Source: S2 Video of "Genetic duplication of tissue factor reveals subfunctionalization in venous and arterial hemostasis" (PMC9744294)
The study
The authors use CRISPR/Cas9 to knock out the two zebrafish copies of the tissue factor gene (f3a and f3b), alone and together, and test what each does in survival, vessel development, blood clotting after laser injury, and the response to chemical stress.

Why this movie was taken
It belongs to the chemical stress test. Larvae at 3 days post fertilization (dpf) were kept for 16 hours in 25 µM epinephrine and 0.01% hydrocortisone, and their hearts were then scored by an observer blinded to genotype. This movie shows the heart region of one living larva at 4 dpf; S1 Video is the control for comparison. The genotype of this larva is not stated, and its treatment is inferred from the text. It appears to be a single transmitted-light colour view with no fluorescent marker; the colours are not labels. There is no printed clock, scale bar or label, and the frame interval and orientation are not given.

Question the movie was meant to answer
How does the heart move, what do the heart and the space around it look like, and where are the blood cells?

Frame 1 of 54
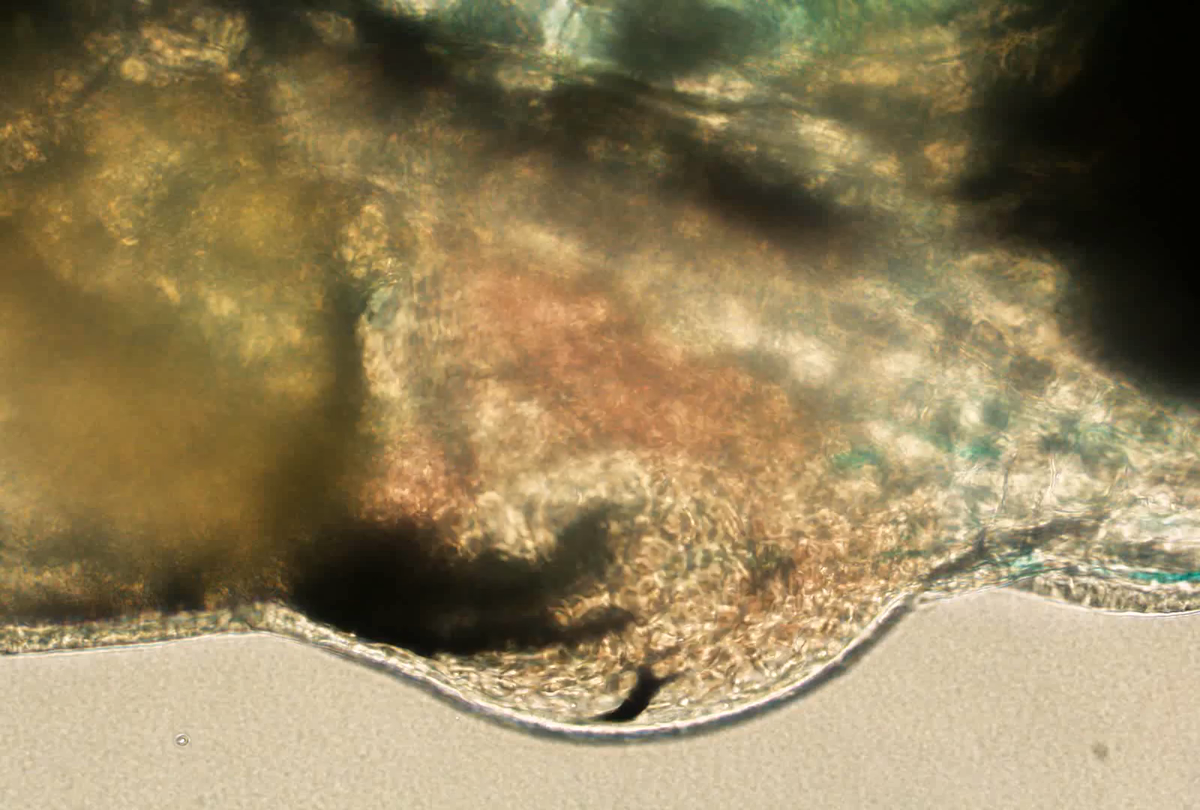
This is the heart of a 4 dpf larva, apparently in side view, lying between the yolk and the lower head, with the densely pigmented eye probably in the dark corner. Normally, venous blood crosses the yolk into the thin-walled atrium, passes to the muscular ventricle and leaves through the outflow tract to the gills and body. The beating chambers sit in a thin pericardial sac whose fluid lets them slide, and nucleated red cells stay inside the chambers and vessels. Tissue factor, displayed by cells around vessels and in heart muscle, starts clotting when blood escapes. Epinephrine drives the heart harder and hydrocortisone is a glucocorticoid stress signal, so the treatment asks whether the heart and its vessels withstand the load.

Here the pericardial region bulges ventrally. Hemoglobin tints a broad area deep within it, presumably blood in or around the chambers, with a second patch beside the yolk. Small refractile, rounded to oval bodies crowd the ventral region almost to the body wall, where I would expect clear fluid. They may be blood cells loose in the sac, but heart wall or overlying skin could give a similar texture. Melanophores hide part of the heart. Whether it beats, and whether these bodies circulate, a still cannot tell.

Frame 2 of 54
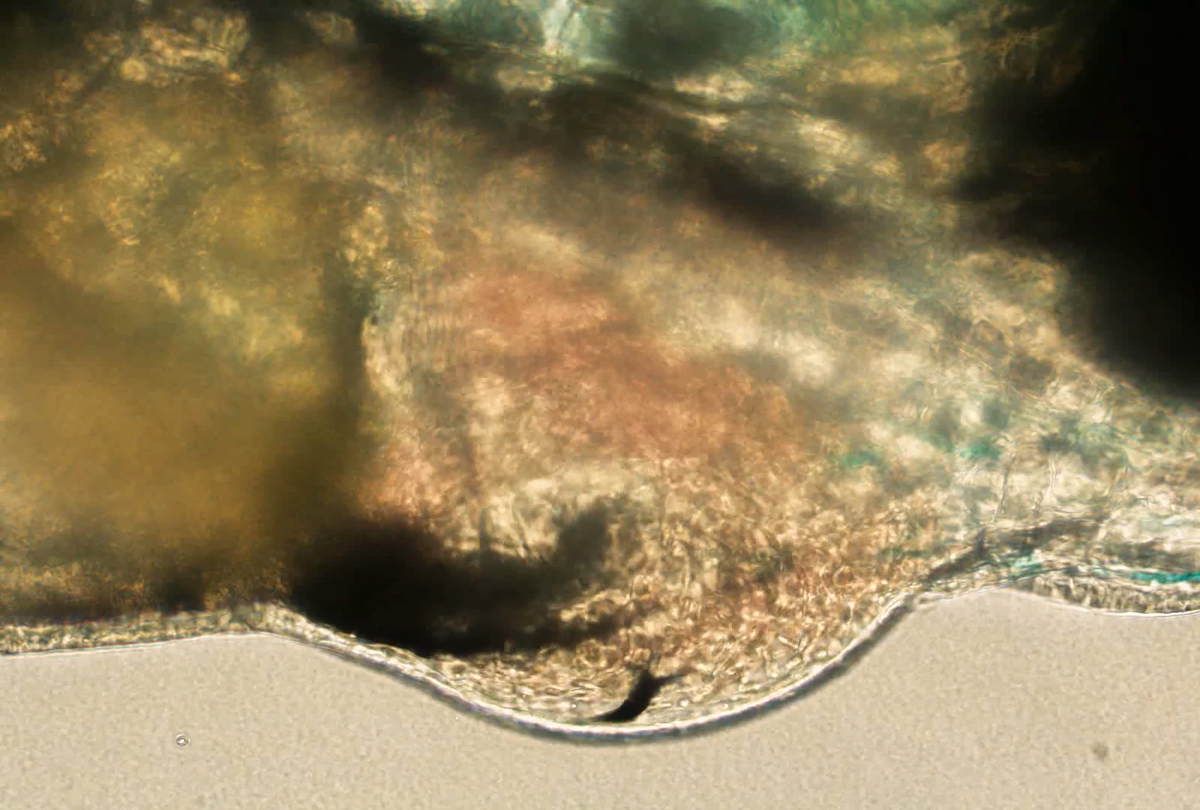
The heart is moving, most likely beating. On the head-facing side of the large pigmented area, the edge between the paler crowd of oval bodies and the more hemoglobin-tinted layer outside it snaps toward the pigment by roughly two cell lengths in this single frame. The pale band deep to the pigment narrows a little, so the blood-tinted region above it reaches slightly further ventrally, and a dark fold stands out beside the yolk. The yolk, body wall and small ventral melanophore hold still, so the motion comes from inside the pericardial region rather than from a shift of the whole larva. Contracting cardiac muscle would draw an edge inward this abruptly, but one interval cannot say which chamber moved.

The refractile bodies around the inner tip of the pigment are carried with the edge and partly blur, while those nearest the body wall change less. This fits loose cells dragged by the heartbeat, but cells inside a contracting chamber, or a textured heart wall sliding under skin, would look similar, so blood in the sac remains unproven.

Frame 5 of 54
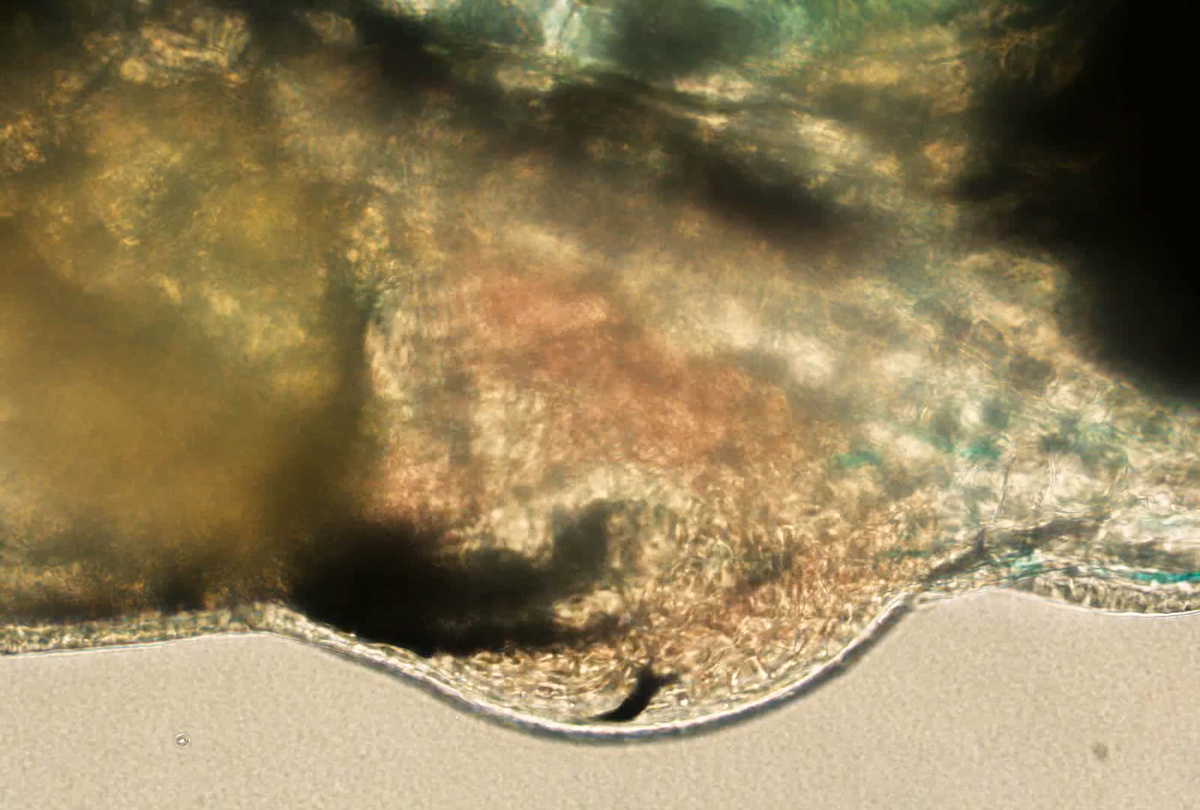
The heart wall makes a push into the crowd of oval cells. The pale arch over the inner tip of the large pigmented area narrows steadily toward the pigment, while a paler cap spreads along the tip's head-facing side and the cleft above the pigmented prong brightens. Cells ahead of the cap move headward together, about half a cell length per frame, as the head-facing edge that snapped inward moves out again. One part therefore narrows while its neighbour widens, as expected if blood or fluid passes between chambers, though a heart swinging in its sac could look similar.

The oval bodies also move close to the body wall, where a row slides toward the yolk while the skin outline and ventral melanophore stay fixed. Overlying skin is therefore unlikely to be their main source. They are probably nucleated red cells in fluid, moved by the heart. A widely dilated chamber pressed against the body wall could also hold some of them.

Deeper in, the fold beside the yolk darkens and then starts to soften. The main blood-tinted region persists without visibly emptying, so this movement does not show effective pumping.

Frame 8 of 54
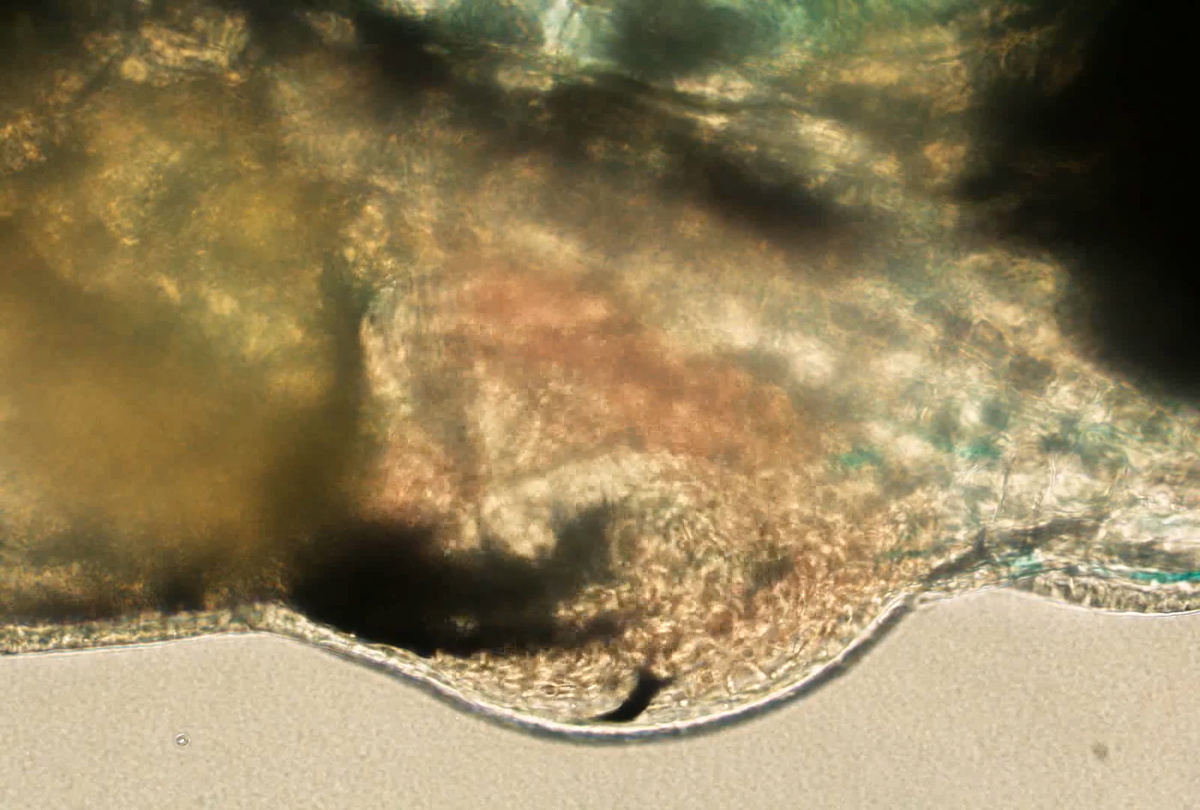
The heart wall recovers from its push and nearly completes an out-and-back movement. The pale, hemoglobin-poor arch over the inner tip of the large pigmented area broadens steadily and becomes continuous, almost regaining its width in the opening frame, while the pale cap on the head-facing side breaks up into separate cells. Swelling that takes longer than the inward snap did would fit relaxation and refilling. The yolk and body wall stay still, and the blood-tinted region deep to the arch keeps its overall extent, so I still see no ejection of blood.

The arch now separates that deeper tinted region from the oval bodies ventral to it. If it is chamber wall seen obliquely, blood lies inside the heart on its deep side and red cells lie loose in the sac on the other. It could instead be cell-poor fluid inside a chamber, or the roof of a dilated chamber containing those cells.

The ventral bodies drift slightly headward again, undoing part of their earlier slide toward the yolk, while one ring-like outline near the body wall barely moves. That looks like cells rocked to and fro rather than carried away.

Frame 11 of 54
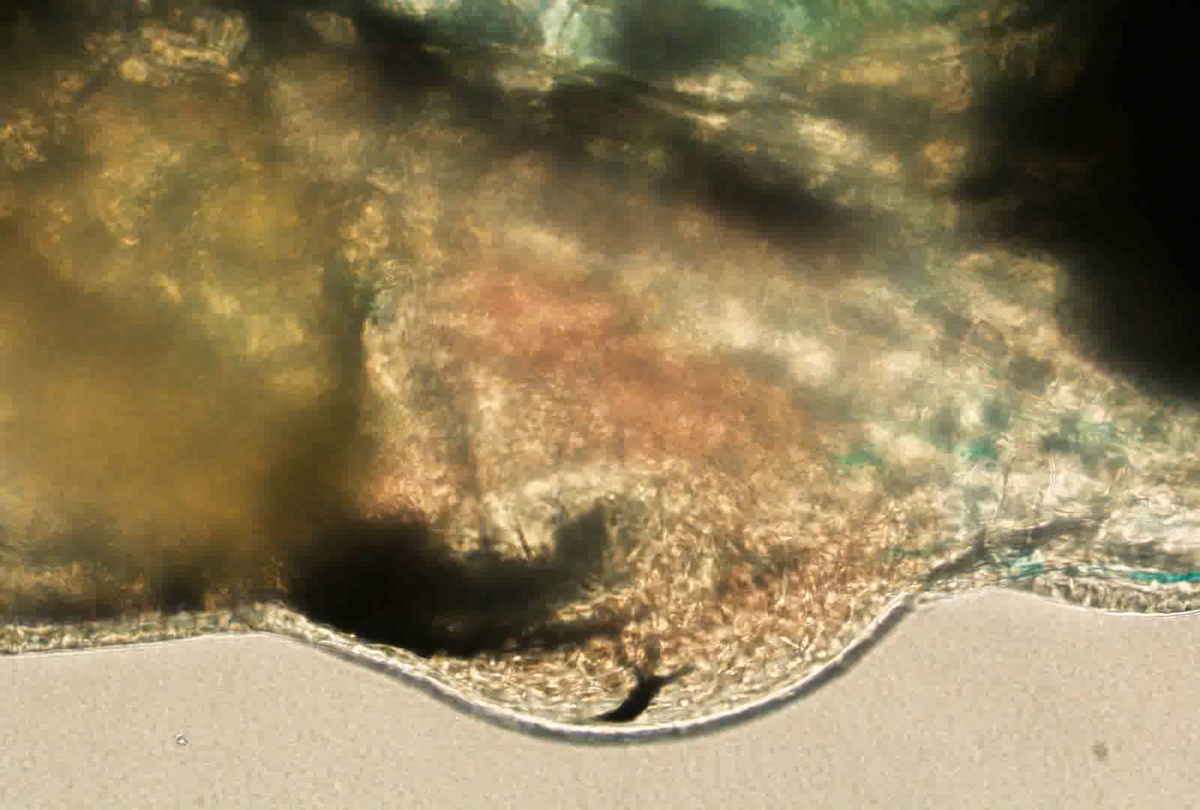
The heart begins a second beat by repeating the abrupt inward snap of the opening frames. The pale arch first reaches its greatest width, then starts to narrow, and in the last frame the head-facing edge of the oval-cell crowd jumps toward the pigment again by roughly two cell lengths. Fine dark strands within the arch sharpen, fade and sharpen again. The scene now closely resembles the second frame, so the wall has gone through one full cycle in about nine frames. The deep blood-tinted region neither empties nor refills visibly, so I still see no effective ejection.

The arch now looks less like a clean partition. Fine cell-like grain appears on its deep side as well as ventrally, so my earlier split between blood inside the heart and red cells outside it needs caution.

Ventrally, many oval bodies stand out as separate cells. They remain packed, yet they move when the edge moves, which argues against one rigid clot throughout this region. The ventral melanophore keeps its base in place while its fine branches come and go, more likely from slight tilting or cells passing over them than from pigment spreading.

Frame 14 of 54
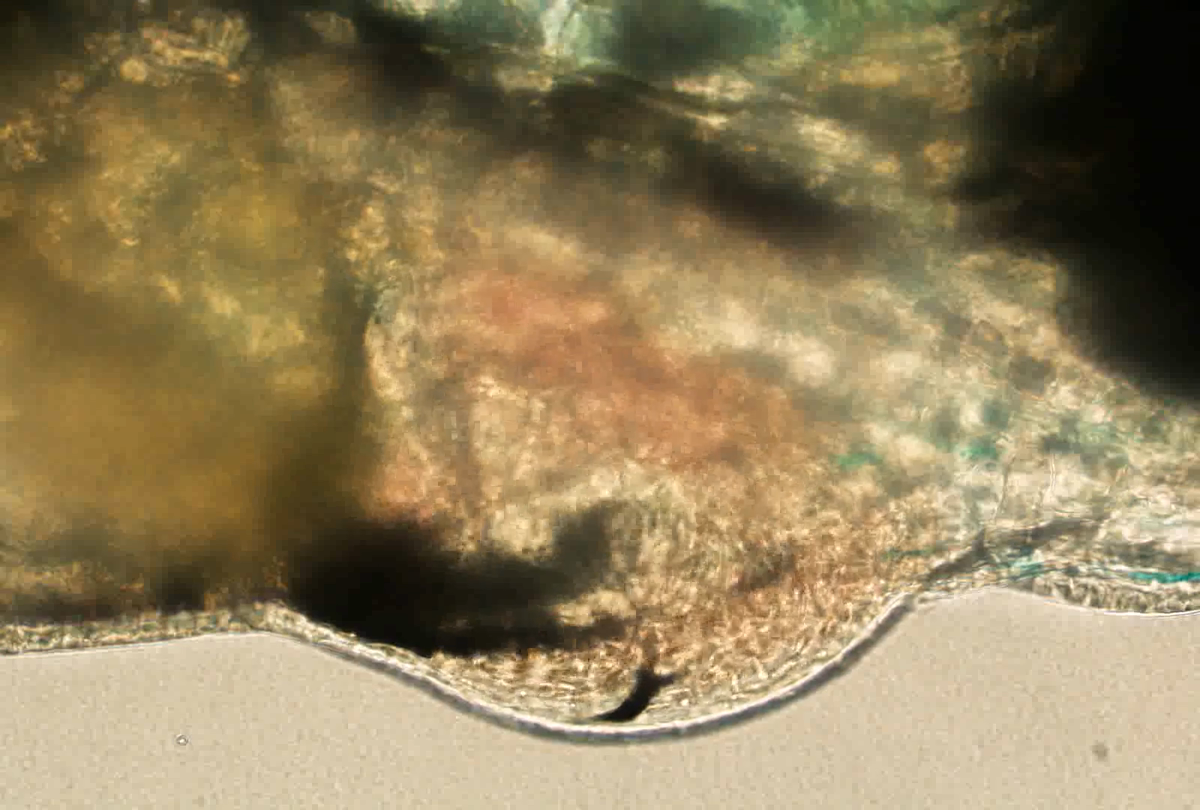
A rounded part of the heart, probably chamber wall, spreads headward into the crowd of oval cells for the second time. Around the inner tip of the large pigmented area, the pale arch narrows from its deep side and extends down its head-facing side into a broader, faintly striated cap. The pale cleft above the pigmented prong opens at the same time. The same sequence ran at the same pace in the previous cycle, while the body wall stays still, so a recurring beat now explains it better than slow filling or drift.

The oval cells ahead of the cap travel headward together for about two frames, by roughly half a cell length per frame at their fastest. Those nearer the body wall form a more strongly hemoglobin-tinted layer curving around this region. The tinted layer outside the moving edge would most simply lie outside the chamber, which favours red cells in the pericardial space. Cells inside that edge could be in a chamber, because the wall cannot be traced all the way round.

Beside the fold near the yolk, the deep tissue pales slightly, perhaps from local blood displacement, but the main blood-tinted area does not empty.

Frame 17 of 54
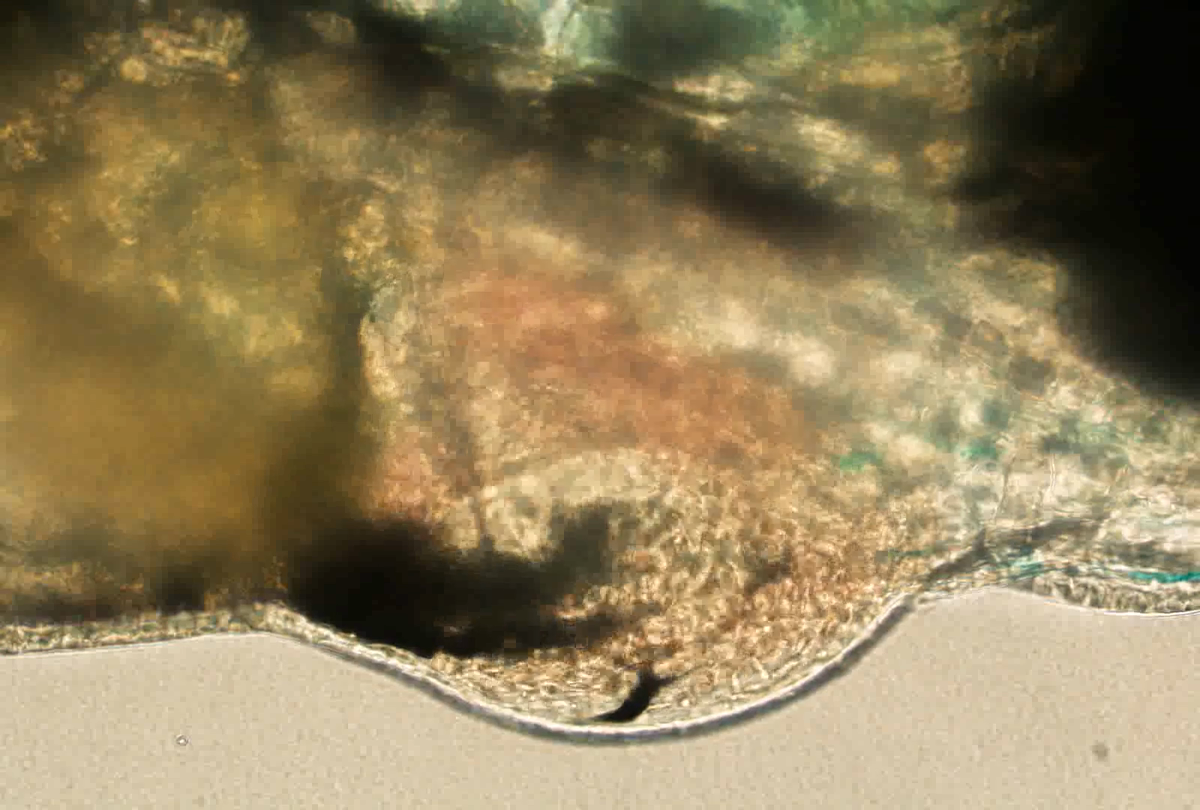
The bulging part of the heart, probably chamber wall, is drawing back, and oval cells are appearing in the space it leaves. The striated cap on the head-facing side of the inner tip breaks up into separate cells. They then fill the pale cleft above the pigmented prong, while the tinted layer along the body wall loosens and spreads inward. With the previous advance, this makes a second out-and-back movement, as expected from a contracting heart, and its phases match the first.

Cells that part for the wall and close in behind it may be red cells loose in pericardial fluid, still unclotted enough to move. Cells refilling a relaxing chamber would look similar, and the gradual swelling of this whole region gives that reading real weight.

The pale arch broadens deep to the tip as a smoother, cell-poor band, and the fold beside the yolk sharpens into a strand reaching the pigment, perhaps tissue pulled taut. The deep blood-tinted region does not empty, so wall motion still comes without visible ejection.

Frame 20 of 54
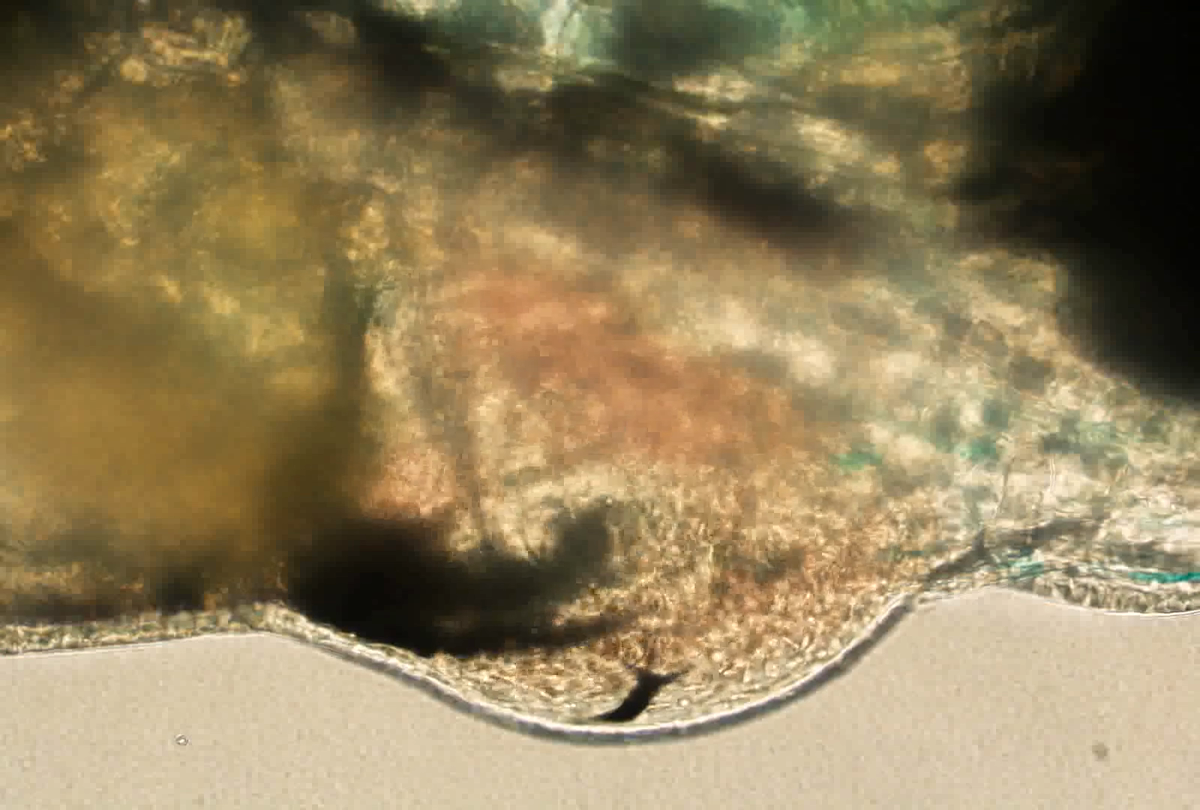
The heart starts its third beat with the same abrupt inward snap and then keeps contracting. Between the first and second of these frames nothing more than the end of relaxation is visible. In the next frame the head-facing edge of the oval-cell crowd jumps toward the pigment, carrying the cells just inside and ventral to it toward the yolk. The pale arch then continues to narrow into the last frame, so the heart is not at rest. The fold running from beside the yolk to the pigment loses its lower end briefly and re-forms, and a second fine strand joins the pigment near its inner tip. Because the fold returns to about the same place, it is probably a fixed part of the heart: chamber wall seen edge-on, or tissue at the venous end being pulled.

The main tinted region stays full and I still see no ejection.

Hemoglobin tint strengthens in patches toward the head-facing body wall as the edge moves away from it, as expected if the more crowded cells outside fill the space the edge gives up. They are pulled one way here, rather than stirred at random.

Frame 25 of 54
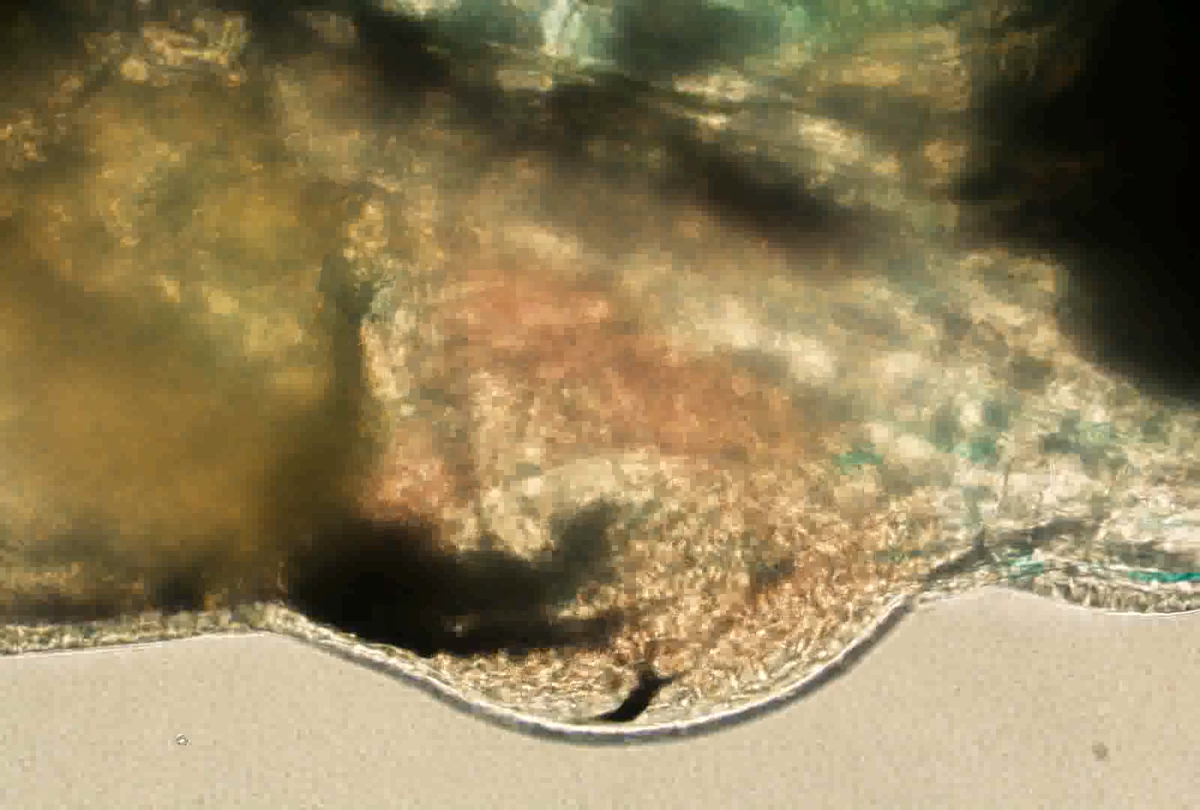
The heart completes its third out-and-back movement, and the timing now looks regular. The pale, faintly striated tissue, probably chamber wall, wraps the head-facing side of the pigment's inner tip, then retreats more gradually as oval cells take its place. As before, withdrawal leaves a broader, smoother, cell-poor arch deep to the tip. Successive pushes have come eight to nine frames apart, and each takes about the same time to build and to fade. This is a steady beat rather than drift, though without a clock the frames give no rate.

The oval cells do not only reshuffle. As the cap spreads, those ahead of it run headward together by about half a cell length per frame, and they come back once it withdraws. Near the body wall, cells slide toward the yolk and then return. The beat therefore rocks the cells to and fro, with no one-way stream seen.

The fold beside the yolk stays anchored while its outline softens, and the second fine strand disappears, probably because it passed through focus or lost tension. The deep blood-tinted region still keeps its extent, so this wall movement produces no visible ejection.

